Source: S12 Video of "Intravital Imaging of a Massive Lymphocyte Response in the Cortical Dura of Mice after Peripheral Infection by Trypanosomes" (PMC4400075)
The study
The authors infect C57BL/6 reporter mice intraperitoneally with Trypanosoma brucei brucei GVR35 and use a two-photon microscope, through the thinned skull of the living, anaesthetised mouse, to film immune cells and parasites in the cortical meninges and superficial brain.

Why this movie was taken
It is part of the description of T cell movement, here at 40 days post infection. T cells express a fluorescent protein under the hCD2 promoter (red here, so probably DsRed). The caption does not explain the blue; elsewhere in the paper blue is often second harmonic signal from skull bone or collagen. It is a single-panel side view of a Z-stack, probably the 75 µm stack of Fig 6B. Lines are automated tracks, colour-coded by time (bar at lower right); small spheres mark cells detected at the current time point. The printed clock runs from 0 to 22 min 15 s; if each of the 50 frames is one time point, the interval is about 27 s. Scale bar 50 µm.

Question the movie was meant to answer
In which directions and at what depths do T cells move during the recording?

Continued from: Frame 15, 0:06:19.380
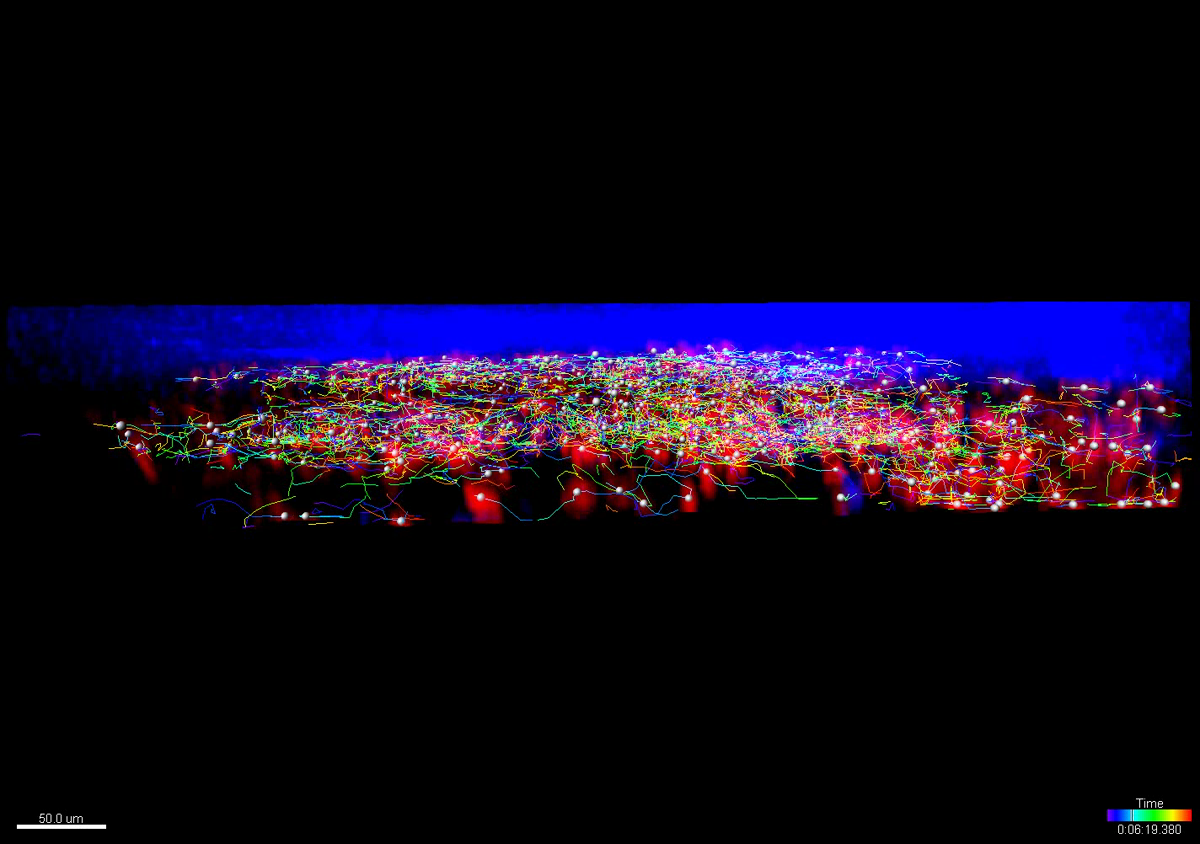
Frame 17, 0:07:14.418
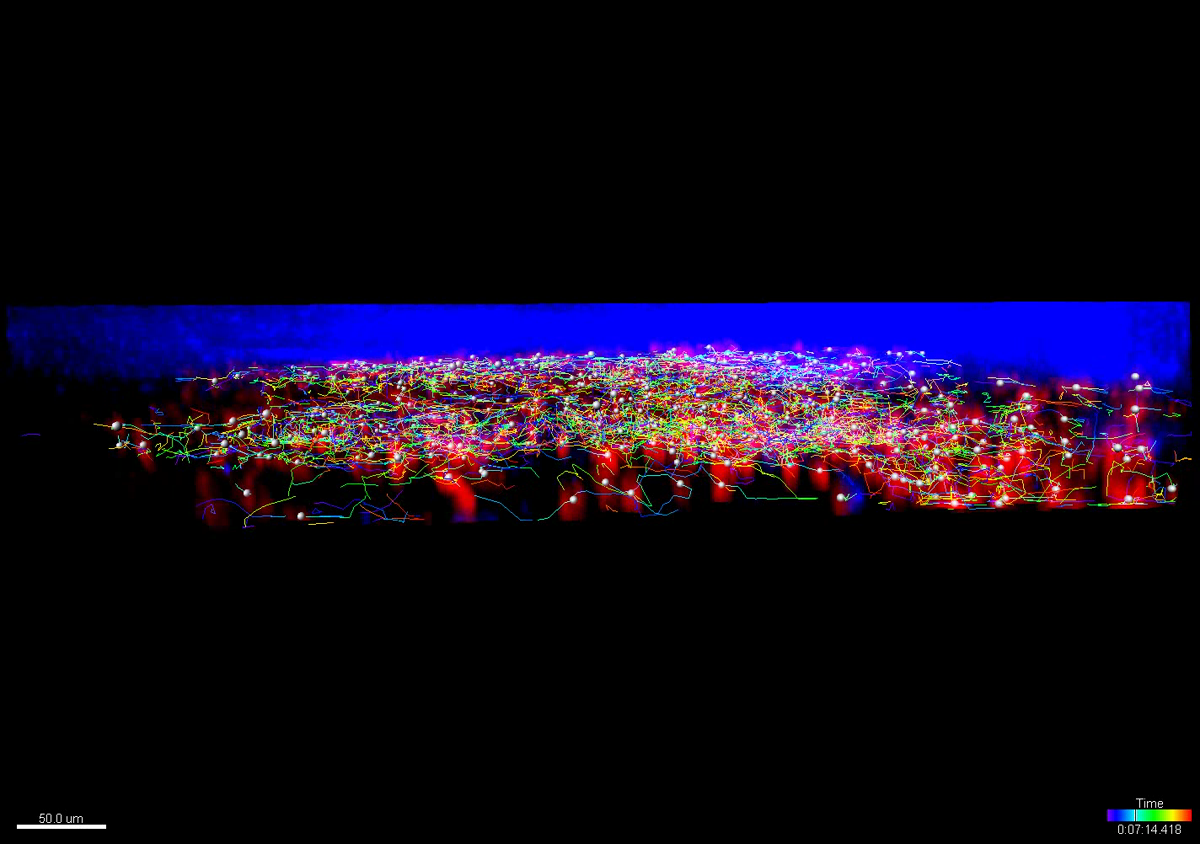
The T cells beneath the crowded band are still trading depths, with more of the followed cells climbing than sinking. Three deep cells rise about 5, 6 and 8 µm while drifting 5-8 µm toward the sparse side. Nearby, one sinks about 7 µm while moving 8 µm the opposite way, mostly in the first half of the interval, and another sinks about 4 µm. A T cell beside the deep second-harmonic structure stays put, so tissue displacement does not explain these paths. The climbs extend the earlier reversals and fit local searching rather than one-way entry into the brain.

At the sparse-side floor, a T cell loses both marker and reporter in the second half, probably by crawling below the stack, while dim reporter and a new marker suggest an arrival nearby. Reporter brightens slightly at the lateral edge, probably through overlap or new arrivals, although fewer floor cells are detected separately.

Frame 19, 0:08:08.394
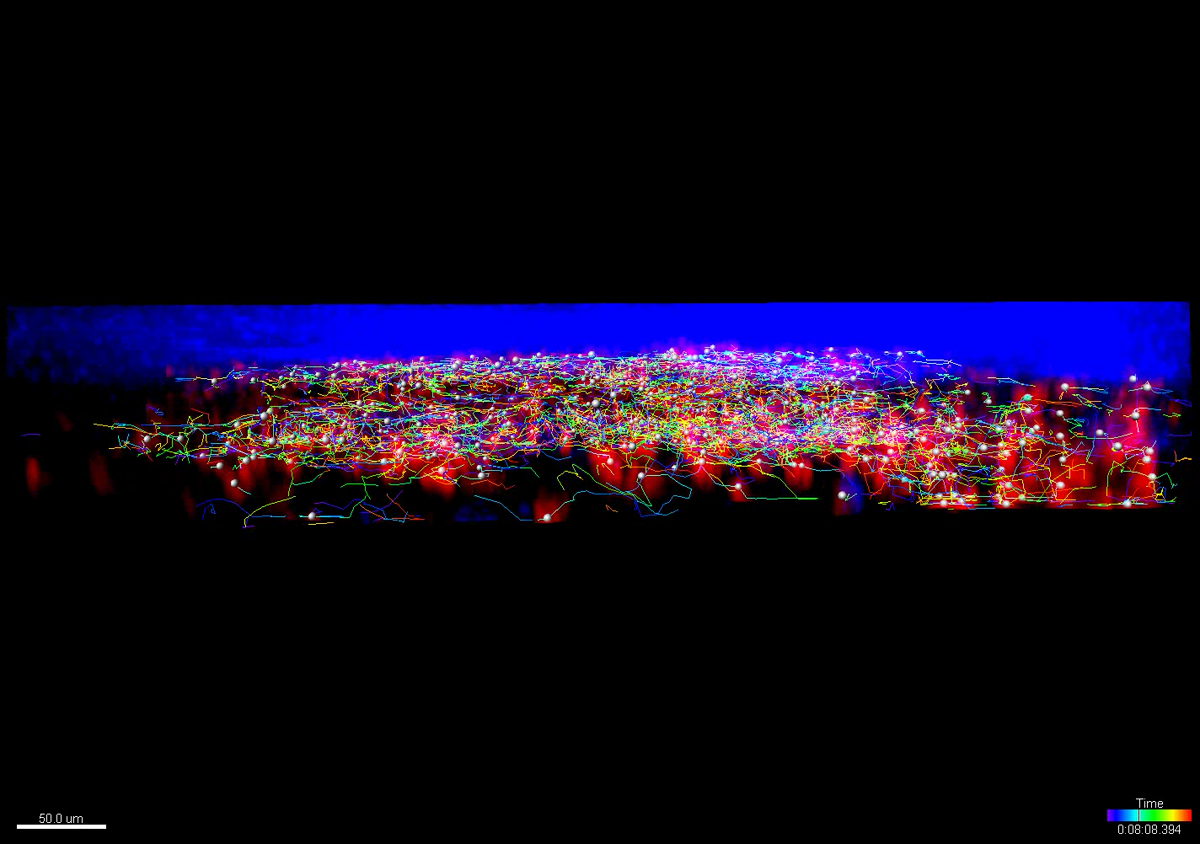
Deep T cells are still exchanging levels, with sinking, climbing and layer-parallel paths side by side. Beneath the crowded band, one travels about 14 µm toward the sparse side while dropping about 10 µm to the stack floor, mostly in the second half of the interval. A neighbour, probably the same cell throughout because it follows its drawn path, slides about 22 µm the same way but rises about 5 µm. The T cell by the deep second-harmonic structure stays within 2 µm, so these are individual paths. Bright deep reporter near the descending cell disappears in the first half, probably as its T cell climbs or leaves.

At the sparse side, one deep T cell rises about 6 µm while another waits, then moves 7 µm along the floor. Beyond the tracked infiltrate, two reporter-positive bodies without markers appear and brighten, probably T cells entering the volume, so the tracks miss part of the population. Such varied steps still suggest local searching, with no net descent.

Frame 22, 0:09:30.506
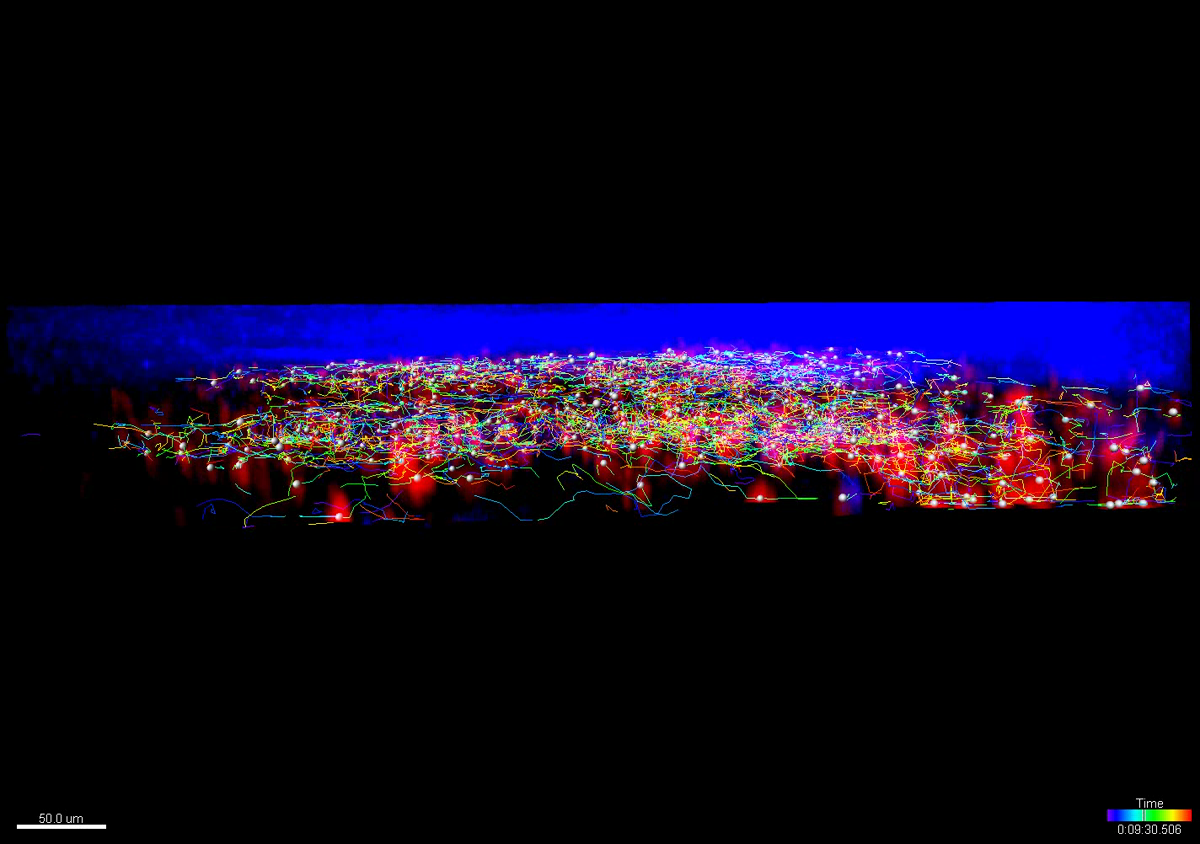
The T cells at the stack floor are now being exchanged with tissue outside the volume while others slide along it. At the sparse side, one travels about 15 µm toward the crowded side, mostly in the first third of the interval. Its reporter strengthens, perhaps because more of the cell has entered from below. Another loses reporter, then its marker, so it probably sinks out. A third drops about 6 µm early, then slides along its new level, for 11 µm sideways in all, while the T cell by the deep second-harmonic structure barely moves.

At the lateral edge, one T cell falls about 9 µm in the first step and pauses as its neighbour stays within 2 µm. Floor detections there rise from one to three, from local descents or arrivals, so this edge shifts deeper without showing brain entry. Beyond the sparse border, the two untracked bodies brighten briefly, then vanish one after the other, probably T cells passing through the edge of the volume.

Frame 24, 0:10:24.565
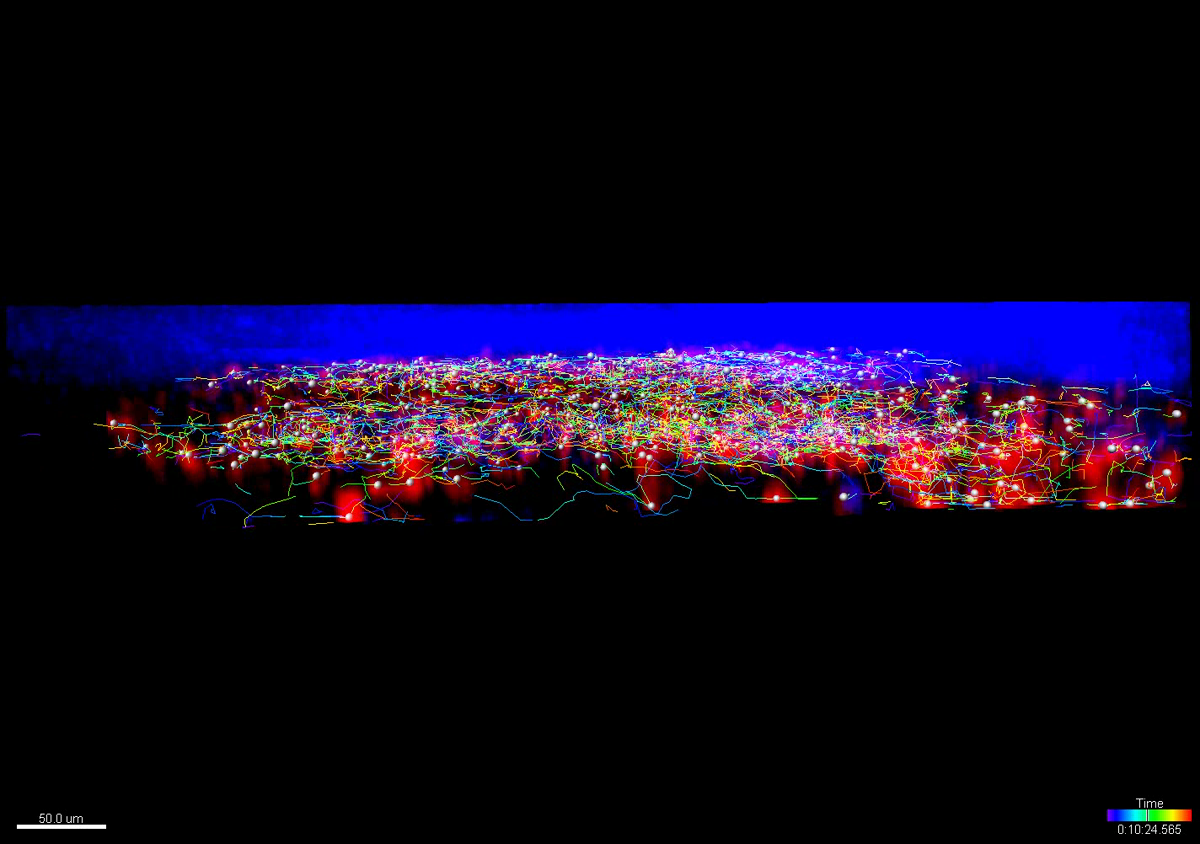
The T cells keep mixing short descents with movement along the layer. Beneath the crowded band, one nearly pauses, then sinks about 12 µm while shifting 6 µm sideways in the second half, nearing the stack floor. Farther along, a floor cell slides about 9 µm toward the crowded side, mostly early, then slows. The T cell by the deep second-harmonic structure stays put, again arguing for individual crawling rather than tissue drift.

At the lateral edge, floor detections fall from three to two, so the recent deeper shift has not grown into a sustained descent; cells may have merged, climbed or left. At the opposite border of the infiltrate, a T cell probably crawls about 20 µm outward and 5 µm upward, if its marker is continuous. Reporter fades near the bone in the lateral infiltrate but strengthens deeper and inward, where T cells probably overlap. This looks like local redistribution, too fast for new expression, without evidence of brain entry.

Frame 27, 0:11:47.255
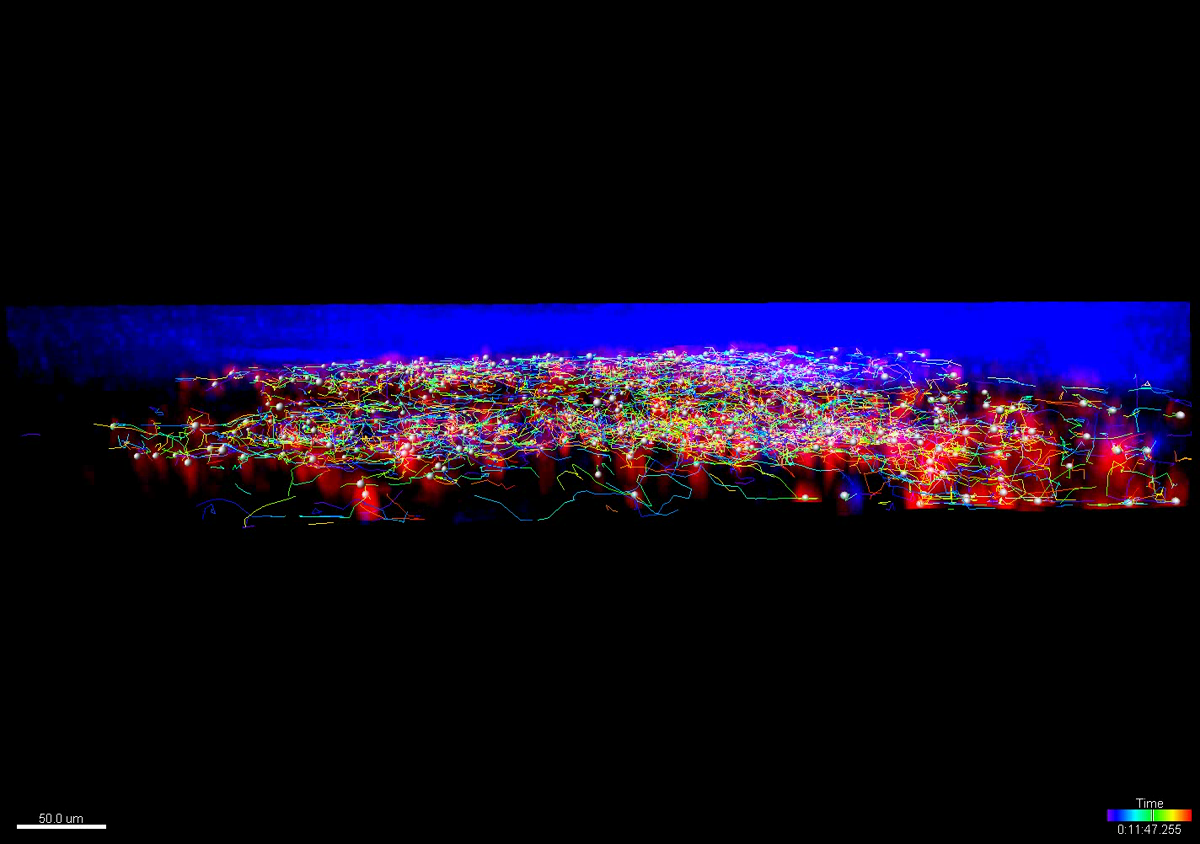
The T cells at the stack floor are still moving independently, with two climbs beside layer-parallel crawling and short descents. The clearest climber is the brightening cell at the sparse side: it leaves the floor in the first half, rises about 12 µm while moving 9 µm inward, and its bright reporter rises with it. Another floor cell waits, then moves about 9 µm toward the sparse side while rising about 6 µm, mostly in the last step. These reversals again show that the floor is not a one-way exit toward the brain. Between them and the lateral side, one slides about 17 µm outward at constant depth, fairly steadily, extending its earlier run; the T cell by the deep second-harmonic structure stays within 2 µm.

At the lateral edge, one T cell sinks about 6 µm before its marker is lost, and a floor cell appearing near it slides about 7 µm outward, while a near-bone neighbour barely moves. Another floor cell there slides about 9 µm inward, then loses its marker. Reporter also fades at the outer edge, probably as a cell leaves the volume, through the side or below. At the opposite border, the T cell that probably crawled outward now pauses, consistent with stop-and-go searching.

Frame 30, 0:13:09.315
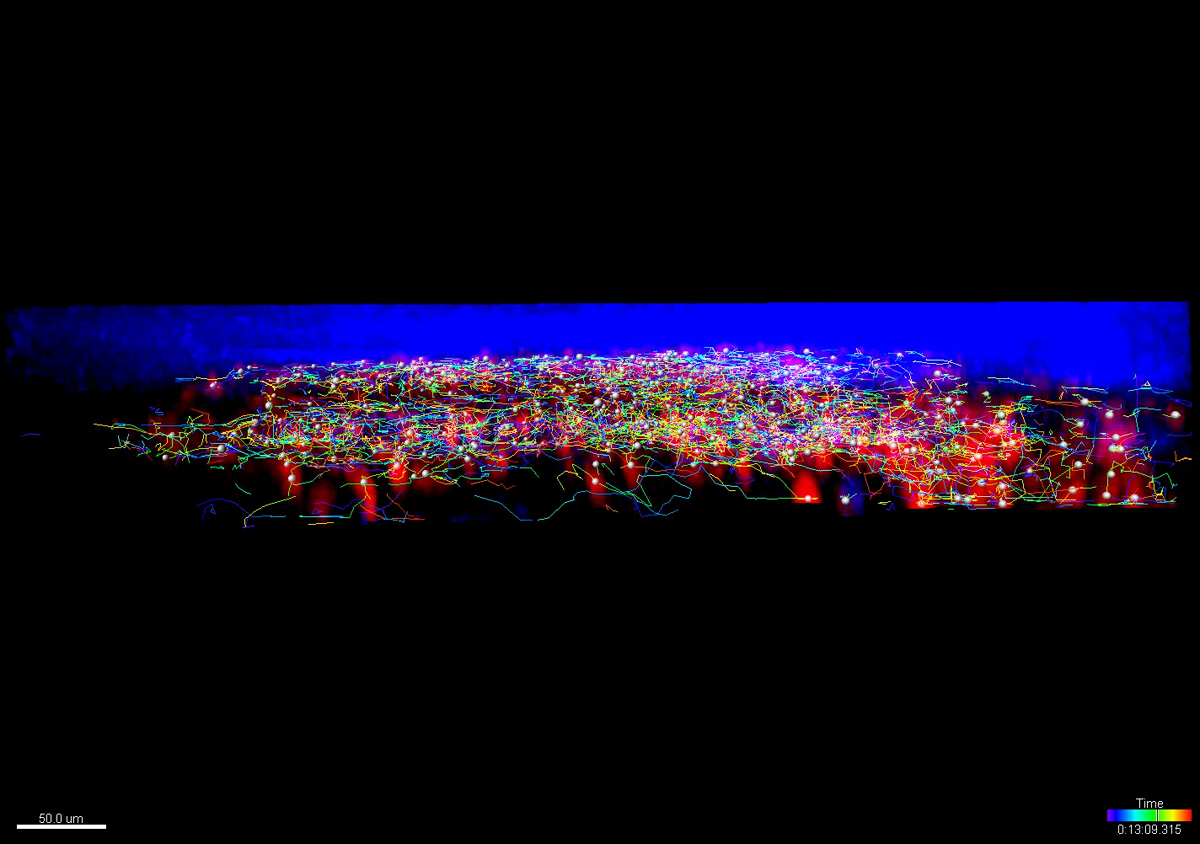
The T cells still combine layer-parallel crawling with short changes in depth. Beneath the crowded band, the cell that had begun climbing from near the stack floor probably continues, going about 22 µm toward the sparse side and rising about 7 µm, mostly in the second half, if its marker is continuous. In the lateral infiltrate, another drops about 6 µm to the floor in the first step and stays there. A near-bone T cell waits, then slides about 9 µm inward at constant depth while a neighbour stays within 2 µm, so each is moving on its own.

The floor cell that ran steadily toward the lateral side has stopped net progress, shifting slightly out and back as its reporter strengthens, perhaps because more of it enters the volume or another T cell overlaps it. At the outer lateral edge, a T cell pauses, then loses marker and most reporter, probably leaving sideways or below. These opposing moves fit stop-and-go searching, without net descent.

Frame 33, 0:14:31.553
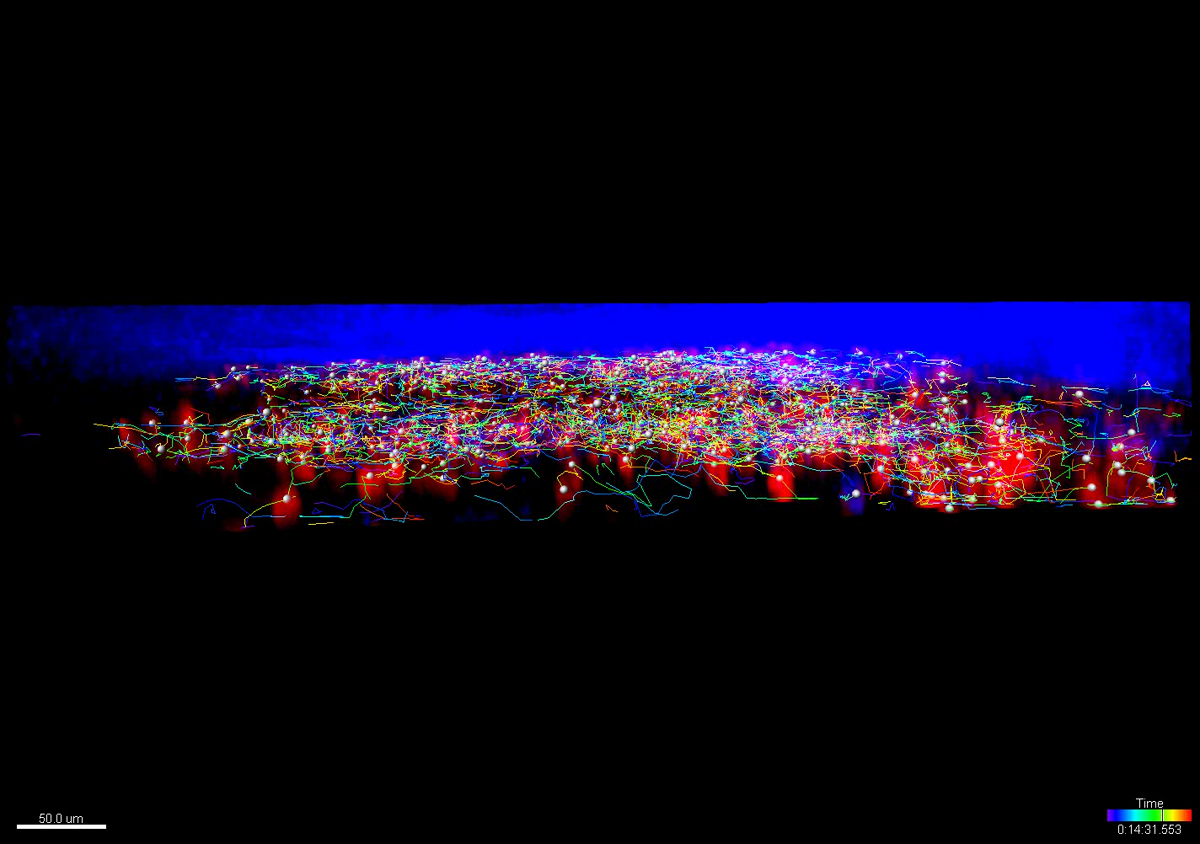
The T cells keep reversing between the stack floor and shallower levels. Beneath the crowded band, the bright floor cell that had stopped running laterally now crawls about 16 µm back toward the sparse side and rises about 11 µm. It slides along the floor first, then climbs mostly in the middle of the interval, with its reporter moving along. By the deep second-harmonic structure, the stationary cell's dim reporter keeps thinning while its marker jumps about 5 µm onto the structure in the last step. That jump is more likely a tracking shift as the signal is lost than a T cell starting to crawl.

At the sparse side, another T cell sinks about 11 µm almost vertically, fastest at first, nearly reaching the floor. In the lateral infiltrate, a newly detected floor cell stays put, probably an arrival, while bright reporter nearby lifts off the floor, suggesting a climb. Reporter also brightens at the sparse border in the second half, probably from T cells crawling outward. Opposing climbs and descents still fit local searching, without net movement toward the brain.

